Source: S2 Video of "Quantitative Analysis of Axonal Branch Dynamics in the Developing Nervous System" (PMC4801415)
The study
The authors reanalyse time-lapse movies of retinal ganglion cell (RGC) axons in the optic tectum of living zebrafish larvae. They match individual branches between frames by computer and estimate how often branches are added and lost, with and without neural activity.

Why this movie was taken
It is the example of the activity-blocked condition; S1 Video is the control. Tetrodotoxin (TTX), which blocks neural activity, was injected into the yolk at 2 dpf, and the larva was held in agarose in a darkened room. RGC axons are sparsely labelled with membrane GFP (green; Brn3c:GAL4; UAS:mGFP). There is a single panel: an oblique dorsal view focused on the optic tectum, anterior to the left. Each frame is a maximum intensity projection of a confocal stack. There are 250 frames, 10 min apart, covering 41 h 40 min from about 2.5 dpf. Scale bar 50 µm. The paper does not identify the round green spots at upper left, or say whether these axons were among those traced.

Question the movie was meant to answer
How do RGC axons and their branches in the tectum behave over time when neural activity is blocked?

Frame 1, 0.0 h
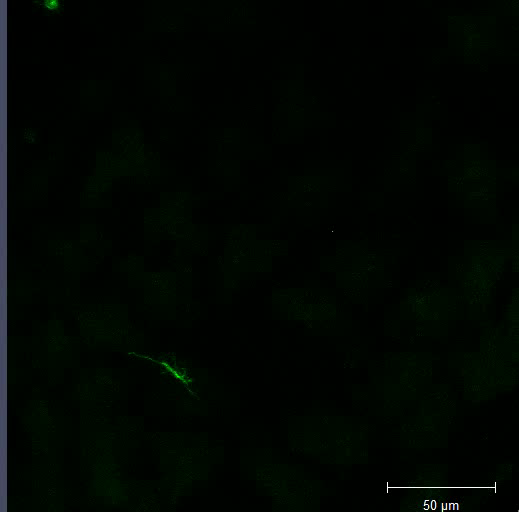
Retinal ganglion cells carry the eye's output to the brain: each sends one axon out of the retina, across the midline and into the opposite optic tectum, where it branches and synapses on tectal neurons. From other work in zebrafish, the arbor is built by trial and error. The axon puts out many short, actin-driven processes, most are withdrawn within minutes to hours, and a few, often those bearing synapses, are kept and extended with microtubules. Spiking is thought to bias that choice, partly through competition with active neighbours. TTX blocks voltage-gated sodium channels and so silences action potentials, but leaves the growth machinery intact; the movie asks how branches are added and lost without spikes.

At about 2.5 dpf, one labelled axon has reached the tectum and is probably still finding its way. Membrane GFP shows a thin shaft from the anterior side leading into a thicker stretch with short, fine side processes and a slender tip pointing posteriorly, about 40 µm in all. This thicker end looks like a growth cone bearing filopodia, although nascent branches cannot be excluded from one moment; only persistence will tell. The dark tectum around it reflects sparse labelling, since unlabelled axons and target cells are presumably present. The round anterior spot remains unidentified.

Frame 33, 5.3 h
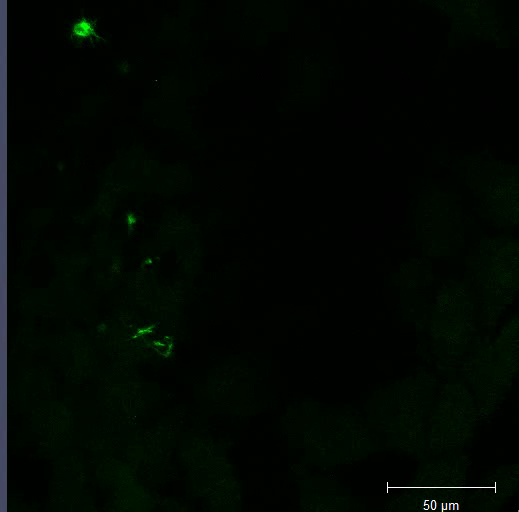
The axon is navigating rather than building a stable arbor. By 0.8 h it bends sharply and doubles back, its splayed, filopodia-bearing growth cone now facing anteriorly. That end keeps changing shape, and between 2.7 and 3.5 h the loop tightens into a near-ring. By 5.3 h there is a compact loop beside a separate bristling tuft; whether the tuft is the same growth cone, a branch or a second axon cannot be told from the projection. The motility and turning persist under TTX, as expected if the actin machinery needs no spikes, though without the control this says nothing about rates.

From about 2.7 h, new GFP-positive tips appear nearby, probably later axons arriving or starting to express. The anterior spot is evidently a cell: it shows a dark centre and changing fine protrusions. A faint neighbouring spot shifts similarly, so its apparent migration is probably largely tissue movement.

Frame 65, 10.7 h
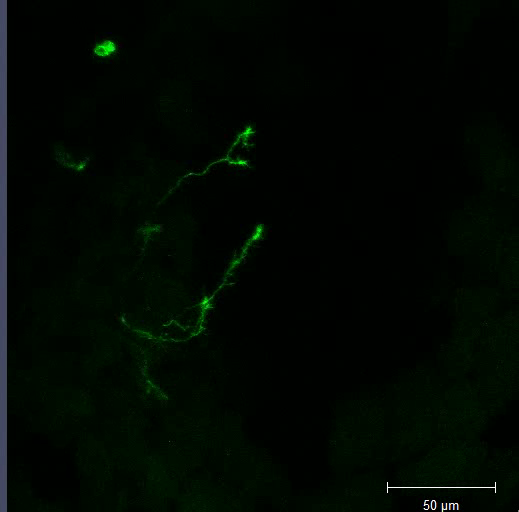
The axons have shifted from local exploration to sustained growth into the tectum. Two growth cones each advance roughly 70 µm, about 13 µm/h with a little of that due to tissue drift, laying down shaft behind them. By 7.2 h the tuft and loop join a common shaft, so they are probably branches of one axon: the tuft became the leading growth cone, while the loop stays behind as a short, thin process. The two axons run side by side toward the posterior tectum.

Branching starts during this advance. The axon nearer the round cell forks by 9.8 h near where its growth cone sat an hour earlier, either by cone splitting or by a branch sprouting just behind it, and both arms survive to 10.7 h. The looped axon's leading end forks at 8.0–8.8 h, but a single tip dominates afterwards. Extension and selective branch loss thus both proceed under TTX.

A later growth cone crosses the loop and meets the leading shaft by 10.7 h, possibly following it. The round cell has lost its protrusions and looks two-lobed; division or vacuoles could explain this.

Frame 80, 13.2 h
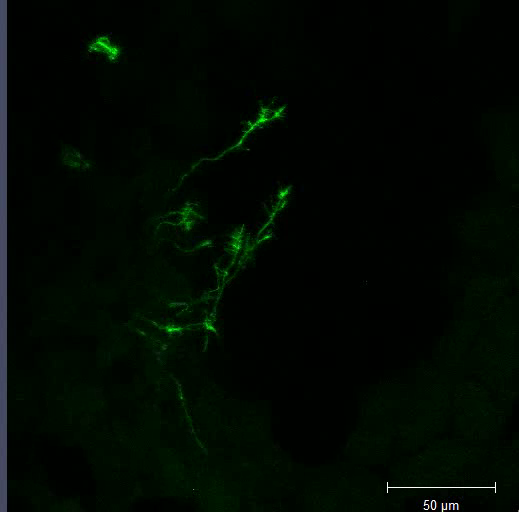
The axons are now moving from pathfinding into arbor building, gaining and pruning branches while their leading tips slow to about 8 µm/h. The axon nearer the round cells settles its fork: one arm shrinks to a short stub by 12.0 h, while the other extends and ends in a splayed tip that is forked again by 13.2 h. Branch selection therefore runs within about two hours without spikes, probably through local loss of actin and adhesive or microtubule support.

On the looped axon's leading shaft, the bristling tuft splits by 11.5 h, and by 13.2 h its foremost tip lies about 35 µm further along, beside the shaft. This favours a later axon following the first, though new side branches remain possible.

More processes appear at the entry region, and one in between the two main axons spreads into a multi-tipped tuft. Another, isolated axon turns away from the others, on the side opposite the round cells, advancing about 30 µm by 12.3 h before stalling. The round cell regrows protrusions without separating into daughters, which weakens the division reading.

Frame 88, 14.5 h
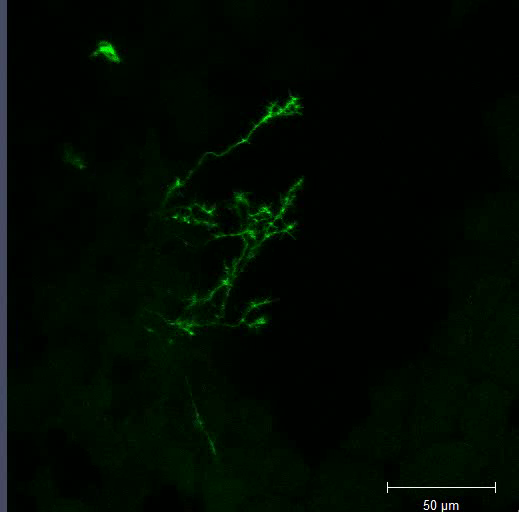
The axons are shifting their effort from advance to local branching. The two leading tips gain only about 7 µm in 1.3 h, part of it tissue drift, well below the earlier 13 µm/h, while the tuft beside the looped axon's shaft opens into several filopodia-bearing branches. Slowing with branching is typical of axons entering their target zone; reaching such a zone here is my guess. Branch initiation clearly needs no spikes.

A short axon from the entry side extends onto this shaft and overlaps it by 14.0 h, so the apparent arbor probably belongs to several axons. The tuft between the main axons becomes two roughly parallel arms. Near the shaft's bend, a growth cone advances about 25 µm and forks by 14.3 h.

A growth-cone-like swelling moves along the shaft of the axon nearer the round cells from 14.0 h, probably a follower. The isolated axon retracts about 10 µm by 13.7 h, then regrows, so its stall was not permanent.

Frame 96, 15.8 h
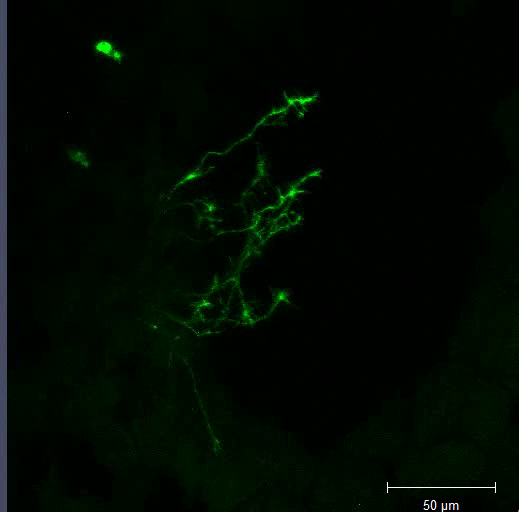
The axons are redistributing growth among branches rather than advancing as a whole. The two leading tips gain only about 8 µm, part of it drift. Meanwhile one branch of the crowded arbor on the looped axon's shaft extends roughly 20 µm sideways into the gap between the main axons, thinning behind a splayed tip. At about 16 µm/h, it matches the earlier pathfinding speed, so the slowdown is local to certain tips, not a tissue-wide exhaustion.

Pruning runs alongside. The fork near the shaft's bend resolves by 15.3 h into one arm with a compact growth cone, within about an hour of forming. The two parallel arms between the main axons become one curved stem with two short tips. Nearby, a process from the shaft's branch point grows a splayed end by 15.7 h, overlapping the neighbouring axon; contact is unproven.

The swelling on the shaft of the axon nearer the round cells advances several micrometres, and its thin tip now leaves the shaft, fitting a follower axon or a side branch. The isolated axon is stalled again.

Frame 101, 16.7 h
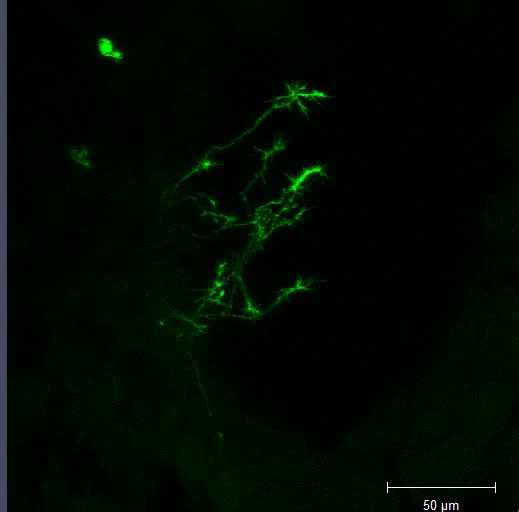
The axons keep elaborating in some places while advancing in others. The main axon nearer the unidentified round cells gains little length, but its end becomes a star of at least six short processes. These are filopodia or nascent branches, which fits an arbor starting from a growth cone; persistence must decide. On the crowded arbor, the branch growing into the gap between the main axons bends posteriorly and gains roughly 9 µm, while the growth cone from the shaft's bend advances a similar distance, so outgrowth still reaches about 11 µm/h under TTX. The leading end thickens, perhaps through growth cone enlargement or a follower overlapping it.

One tip of the older tuft between the main axons lengthens about 7 µm and now overlaps the crowded arbor's side process; contact is unproven. The swelling on the shaft moves steadily forward, fitting a follower axon or a travelling growth cone.

The isolated axon loses its growth cone and thins to a faint, interrupted process with a small spot about 7 µm behind the earlier tip. That could be withdrawal, but so dim a process may simply have fallen below detection or left the imaged depth.

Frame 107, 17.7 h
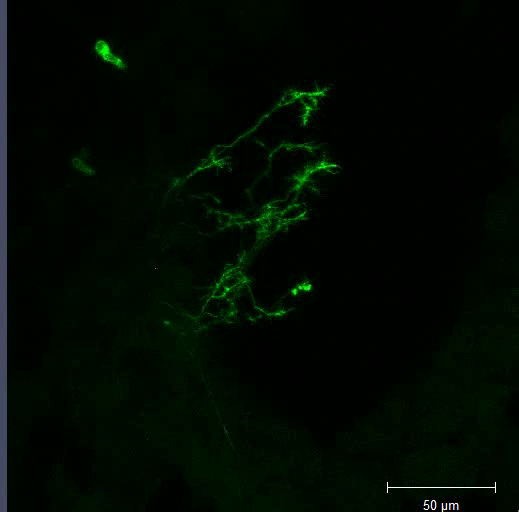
The axons lose one branch abruptly while others keep growing. The growth cone sent out from the crowded arbor's shaft bend loses its filopodia and condenses by 16.8 h; its connecting shaft then fades, and by 17.7 h only a cluster of bright beads remains. This looks like local degeneration or shedding of a distal segment, not ordinary retraction, which would draw membrane back into the shaft. The cause is unknown; light damage is possible, and TTX cannot be blamed without the control. The base survives and has regrown a process of roughly 15 µm toward the remnants.

The star on the main axon nearer the round cells resolves largely into a leading tip and one side branch, so most of its processes behaved as filopodia. The crowded arbor's branch in the gap between the main axons, which I will call the middle branch, splits at its tip; then its posterior arm wins and extends over 10 µm.

The isolated axon's thin process is continuous again and reaches about 9 µm beyond the spot that marked its tip an hour earlier, so it had not simply been lost.

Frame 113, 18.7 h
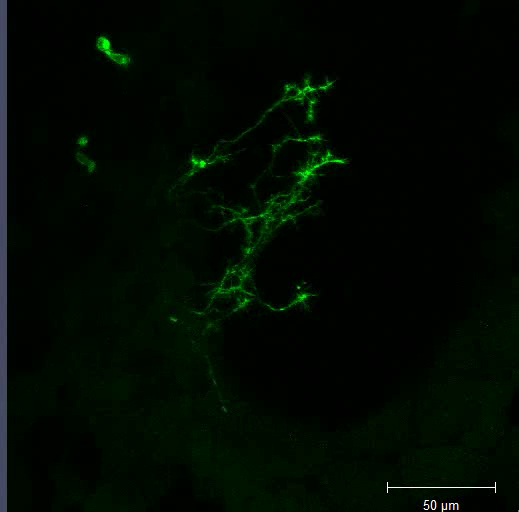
The axons are replacing lost growth while still testing side processes. At the shaft bend, the shed beads dwindle to two or three small points by 18.3 h, through breakdown, engulfment by an unseen cell or dispersal. The surviving base advances roughly 10 µm beside them and carries a splayed growth cone by 18.7 h. The loss was therefore local: the parent axon still supplies membrane and assembles a working tip under TTX.

Thin extensions bridge the gap between the main axon nearer the round cells and the middle branch at 18.2, 18.5 and 18.7 h. Some come from the main axon's side branch and some from the middle branch, and each lasts only a frame or two. This resembles filopodial sampling from both sides; contact is unproven. In the crowded arbor, a process bridging the lower shaft and a side branch appears around 18.2 h and persists.

The follower-like swelling stalls and condenses into bright beads while its thin tip remains, possibly stalled membrane or early degeneration. The isolated axon truly retracts now, by about 15 µm with a compact tip. A small spot of unknown origin appears beside the fainter round cell.

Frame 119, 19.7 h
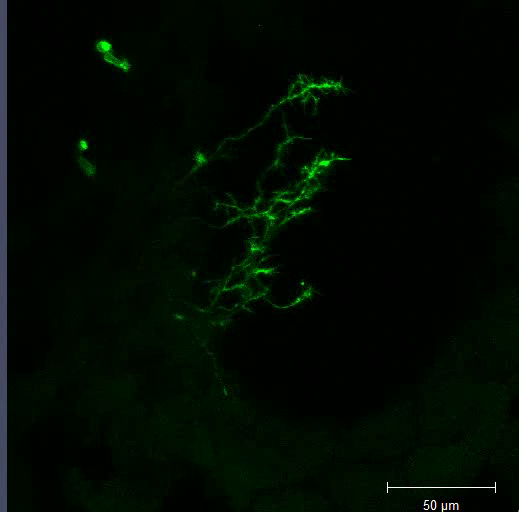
The axons are trading growth between branches, with little net advance. The main axon nearest the round cells shortens and thins its side branch while its leading segment thickens and gains roughly 6 µm, mostly after 19.3 h. The middle branch's posterior arm thins and draws back several micrometres; a spur appears at its bend by 19.5 h and by 19.7 h is a fine process reaching toward the main axon's shaft; contact is still unproven. Such swaps fit competition for membrane or cytoskeletal supply within an arbor, though independent local events could look the same.

In the crowded arbor, a stout side process of about 10 µm emerges around 19.2 h and persists to 19.7 h, possibly a nascent branch. The regrown branch at the shaft bend slows, losing much of its splay beside one remaining bead.

The swelling becomes one compact body as its thin tip withdraws. A paused growth cone, a stalled follower or a retracting process would all look like this. The isolated axon retracts another 7 µm.

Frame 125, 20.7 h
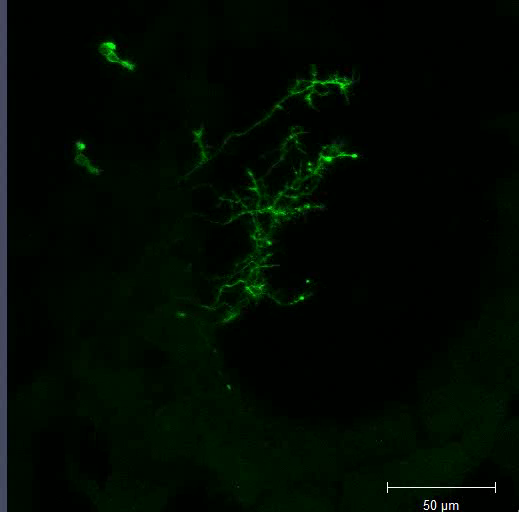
The axons are starting new branches while withdrawing others. The compact body beside the main axon's shaft is not dying: from 20.2 h it sends out a process that reaches about 12 µm and forks at its tip by 20.7 h, as a paused growth cone or branch would. In the crowded arbor, a process appears near the base of the middle branch's stem around 20.0–20.2 h and grows to about 15 µm with short spurs, a probable nascent branch. New outgrowth under TTX thus still arises behind the leading tips.

The middle branch withdraws its fine extension toward the main axon by 20.0 h, becoming a compact tuft, which favours transient sampling. The stout side process of 19.2 h thins to a filament, weakening the nascent-branch reading.

From about 20.3 h, bright swellings line another of the crowded arbor's side branches and stud its leading segment. They could be ordinary varicosities or the first beading of a failing axon. The regrown branch at the shaft bend also loses its splay and condenses into beads, resembling the prelude to the 17.7 h loss. The isolated axon's shaft fades, its tip a faint spot.

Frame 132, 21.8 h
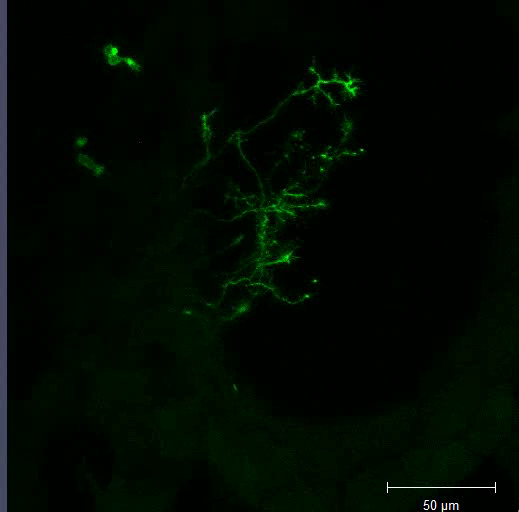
One axon, or at least a large part of one, appears to be degenerating while its neighbours grow. From about 21.3 h the middle branch and the crowded arbor's leading segment break into beads, and by 21.8 h their shafts are largely gone. The near-synchrony, and the middle branch's origin in that same arbor, suggest that both belong to one cell, with cytoskeletal collapse behind the beading. Death of the parent RGC, local pruning or light damage could each explain it, and TTX cannot be singled out. A thin process still runs through the debris to a faint tip that extended toward the main axon around 21.0 h, so probably a second axon shares this path and survives.

The branch from the middle stem's base lengthens about 15 µm, mostly between 21.0 and 21.7 h, and overlaps the main axon's shaft; contact is unproven. Below it, a side process thickens and bears a growth cone by 21.8 h. The beaded branch at the shaft bend is still continuous, so beading alone does not mean imminent loss within an hour.

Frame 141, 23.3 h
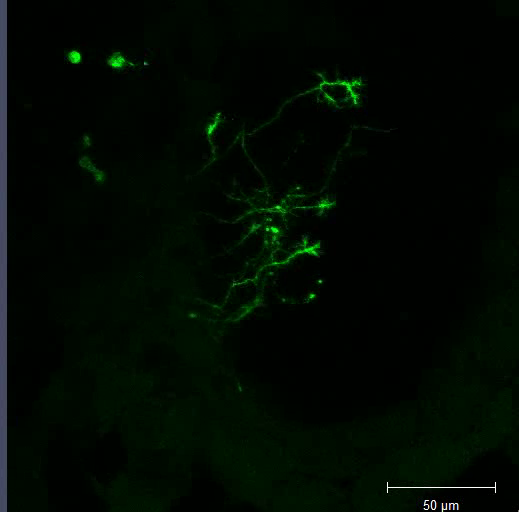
The degenerating axon is being cleared while surviving axons take growth forward. Debris of the middle branch and leading segment fades from 22.3 h and is almost gone by 23.3 h, through breakdown or engulfment by unlabelled cells. Loss now reaches back: bright bodies form in the crowded arbor's shaft at 22.3 h and its branching stretch breaks into beads. The beaded shaft-bend branch fragments too, leaving separate spots by 23.3 h. Tip-before-shaft loss fits progressive dying back of one axon, but severed zebrafish lateral line axons can also bead and fragment from the far end inward [PMC3780720], so the order does not reveal the cause.

The thin process along the degenerated path persists, then turns and extends about 20 µm by 23.3 h, strengthening the second-axon reading. Below, the growth cone advances roughly 12 µm on a now-continuous shaft from the entry, and another entry process extends about 10 µm. So the failure is selective, not tissue-wide.

The main axon's tip bends without net advance. The lobed round cell becomes two separate bodies at 22.3 h, through division, fragmentation or two cells parting.

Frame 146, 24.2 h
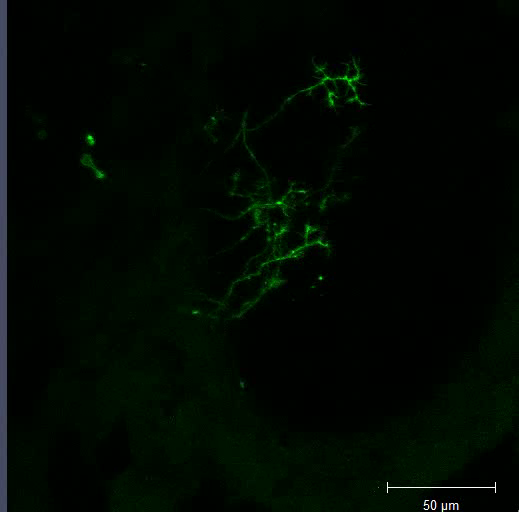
The labelled population is losing more processes while survivors keep arborizing. The branch or axon beside the main shaft, probably the one that restarted at 20.2 h, breaks into beads from 23.7 h, and only faint debris remains by 24.2 h. That favours fragmentation over retraction; the cause is unknown.

The process that turned along the degenerated path loses its last ~18 µm and its shaft becomes faint and interrupted; retraction, early breakdown or loss of focus could explain this, and its survival is uncertain.

Meanwhile the main axon opens its tip into a spread of many short branches with little shaft advance, consistent with early arbor formation. Below, the lower growth cone forks, sending out a side arm of roughly 8 µm, and the neighbouring entry process advances about 14 µm. Growth under TTX thus persists locally.

The two bright round cells vanish one after the other between 23.8 and 24.2 h, with fragments lying beside the last one at 24.0 h. This fits cell breakdown and clearance, though departure from the imaged volume remains possible. The fainter cell and its companion spot, farther from the edge of the field, are still there.

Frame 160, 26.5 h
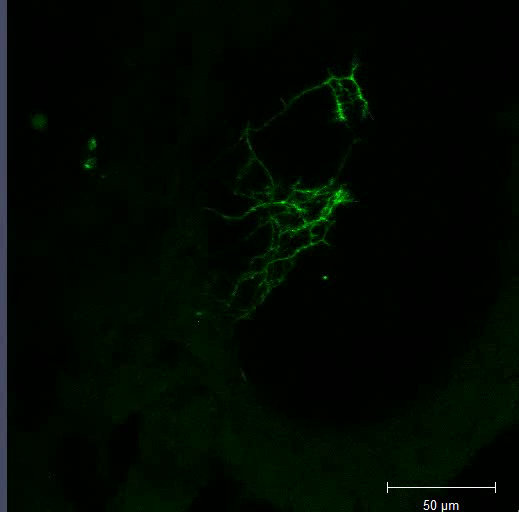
The surviving axons are rebuilding a dense arbor where the previous one broke down, so recent loss and TTX together do not prevent regrowth. The lower axon's side arm, about 8 µm long at 24.2 h, reaches roughly 20 µm by 25.0 h, though overlap with an existing faint tuft may exaggerate this; it then thickens into a splayed, filopodia-bearing end. The sister tip barely advances. From 25.3 h, a neighbouring branched process extends posteriorly, and by 26.2 h it and a process from the middle stem converge on this arm. Shared guidance or fasciculation could explain that, but contact is unproven.

The main axon sheds most of its short processes and keeps two arms of nearly 20 µm, directed toward the rebuilt arbor, with fine twigs between them, consistent with selective branch retention. One twig overlaps the faint process's tip at 26.2 h, then withdraws. That process has persisted, arguing against imminent breakdown.

Debris beside the main shaft clears by 25.0 h. The two bright round cells do not return. The fainter cell nearby shrinks to a compact body and sheds small fragments from about 25 h, as a dying cell might, and a new dim round cell becomes visible beside it.

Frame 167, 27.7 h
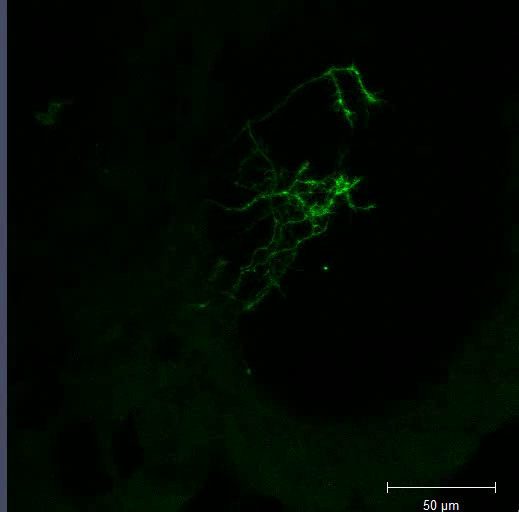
The surviving axons are converting a compact, exploratory arbor into one with new directed branches, while the main axon prunes. From the dense splayed end, a process emerges around 27.3 h and reaches about 15 µm posteriorly by 27.7 h, bending with a bristled tip. On the opposite side, a stout process of similar length grows toward the main axon from about 26.8 h and persists, making it a probable nascent branch. Between them, overlapping processes thicken into a tangle; whether they adhere is unproven. The lower sister tip draws back to the shaft, another case of local selection without spikes.

The main axon loses the twigs between its two arms, so most were probably filopodia. Both arms remain, and the posterior one turns posteriorly with a splayed tip.

The faint process fades and shortens by roughly 10 µm, so its survival is again doubtful. The shrunken anterior cell and its companion spot disappear by 27.5 h, so they, like the brighter pair before them, condensed before being lost, which suggests cell death and clearance. The dim cell that recently appeared beside them becomes irregular and extends a protrusion. A phagocyte carrying ingested GFP could look like this, but that is a guess.

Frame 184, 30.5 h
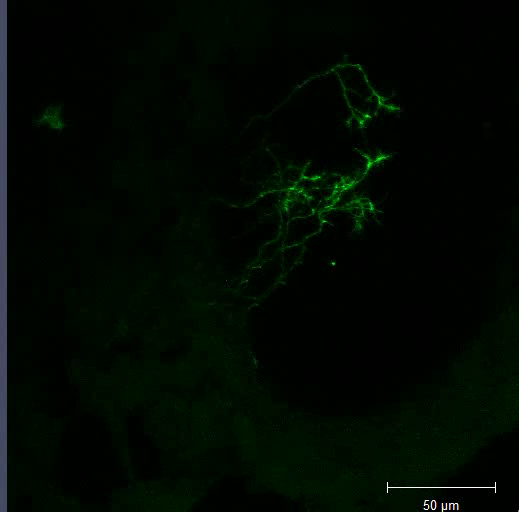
The surviving axons are turning single branches into leading growth cones and tufts, so arbor expansion continues under TTX. The dense splayed end gives way to one dominant branch, which from 28.2 h advances steadily, roughly 15 µm after allowing for drift, and ends in a forked, filopodia-bearing cone by 30.5 h. The neighbouring process of 27.7 h instead stops lengthening and opens into several curved branches, probably redirecting membrane and actin locally. The stout process toward the main axon persists without extending, supporting a real branch.

On the main axon, both arms survive. The inner tip forks by 28.2 h and sprouts a twig lasting about two hours; the outer advances about 8 µm.

The process joining the main shaft to the middle stem separates by 29.0 h and shortens roughly 15 µm, although signal also fades nearby. Since the distal arms remain intact, this was probably another axon's branch withdrawing.

Beside the entry, an elongated end that had appeared by 27.3 h rounds into one bright body by 28.8 h and is gone by 30.2 h. An arriving axon that failed would look like this, though it may have left the imaged depth. The dim anterior cell changes shape in place, leaving its identity open.

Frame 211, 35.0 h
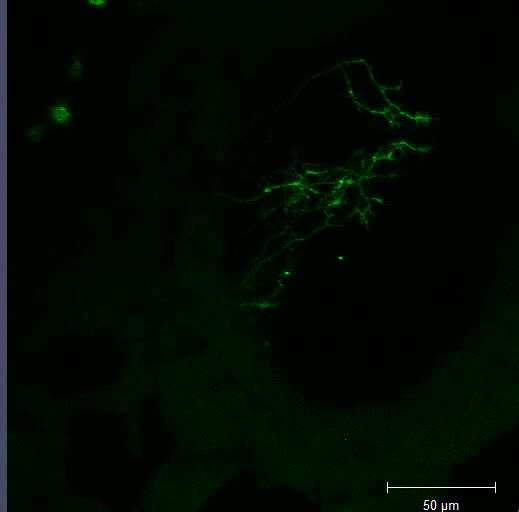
The arbors keep expanding at their leading edge while one feeding shaft fails near the entry. From about 33 h the shaft nearest the entry side of the tectum brightens in spots; by 34.3 h beads run along it and into the stretch beyond, and by 35.0 h only isolated beads remain there. Unlike the earlier tip-first loss, the shaft goes while much of the arbor beyond it is intact. Those branches may belong to neighbouring shafts, which survive; any cut off from their soma would probably fragment next, since severed zebrafish lateral line axons do so about three hours after cutting [PMC3780720]. A splayed, spindle-like end appears beside the remnants, possibly a new axon or a severed stump.

The dominant branch first turns toward the main axon, overlaps its processes around 32.0 h and again near 34.3 h, then runs separately by 35.0 h, having gained about 14 µm after drift. Such brief meetings fit sampling; contact is unproven. The main axon's outer arm advances similarly and keeps a side branch, while its inner arm curves posteriorly to overlap it. Nearby, the tuft condenses into one stem, then forks.

Additional round cells appear anteriorly, suggesting cells entering the volume or starting to express GFP, though tissue movement could contribute.

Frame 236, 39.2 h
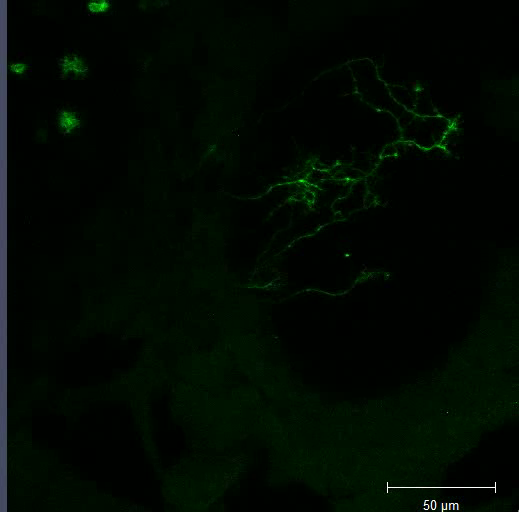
A new axon is colonising the territory where a shaft had just failed. The spindle-like end near the entry advances roughly 48 µm, at almost 18 µm/h until 36.3 h and then progressively slower, laying down a continuous shaft behind a cone that becomes broader and more splayed. Sustained extension rules out a passive severed stump; a regenerating one is less likely than a late arrival. A second splayed end at the entry, seen from about 37.5 h, may be another newcomer, and a faint growth cone creeps in near the main axon's own entry from about the same time. Pathfinding thus remains vigorous under TTX.

The failed shaft's beads clear by about 37.0 h. The arbor beyond thins, especially its posterior tuft, but does not fragment within four hours, so the surviving shaft and a separate process entering more anteriorly probably supply most of it.

By 36.3 h the main axon's two arms each meet the dominant branch, closing a loop that persists for three hours, unlike the earlier brief encounters. Adhesion or fasciculation could stabilise these meetings, though contact remains unproven. The outer arm's side branch lengthens and ends in a compact tuft.

The anterior cells become spikier and another appears. Their identity is unknown; motile cells are possible, and so are non-retinal cells expressing the transgene, since a brn3c driver also labels hair cells [PMC6145912].

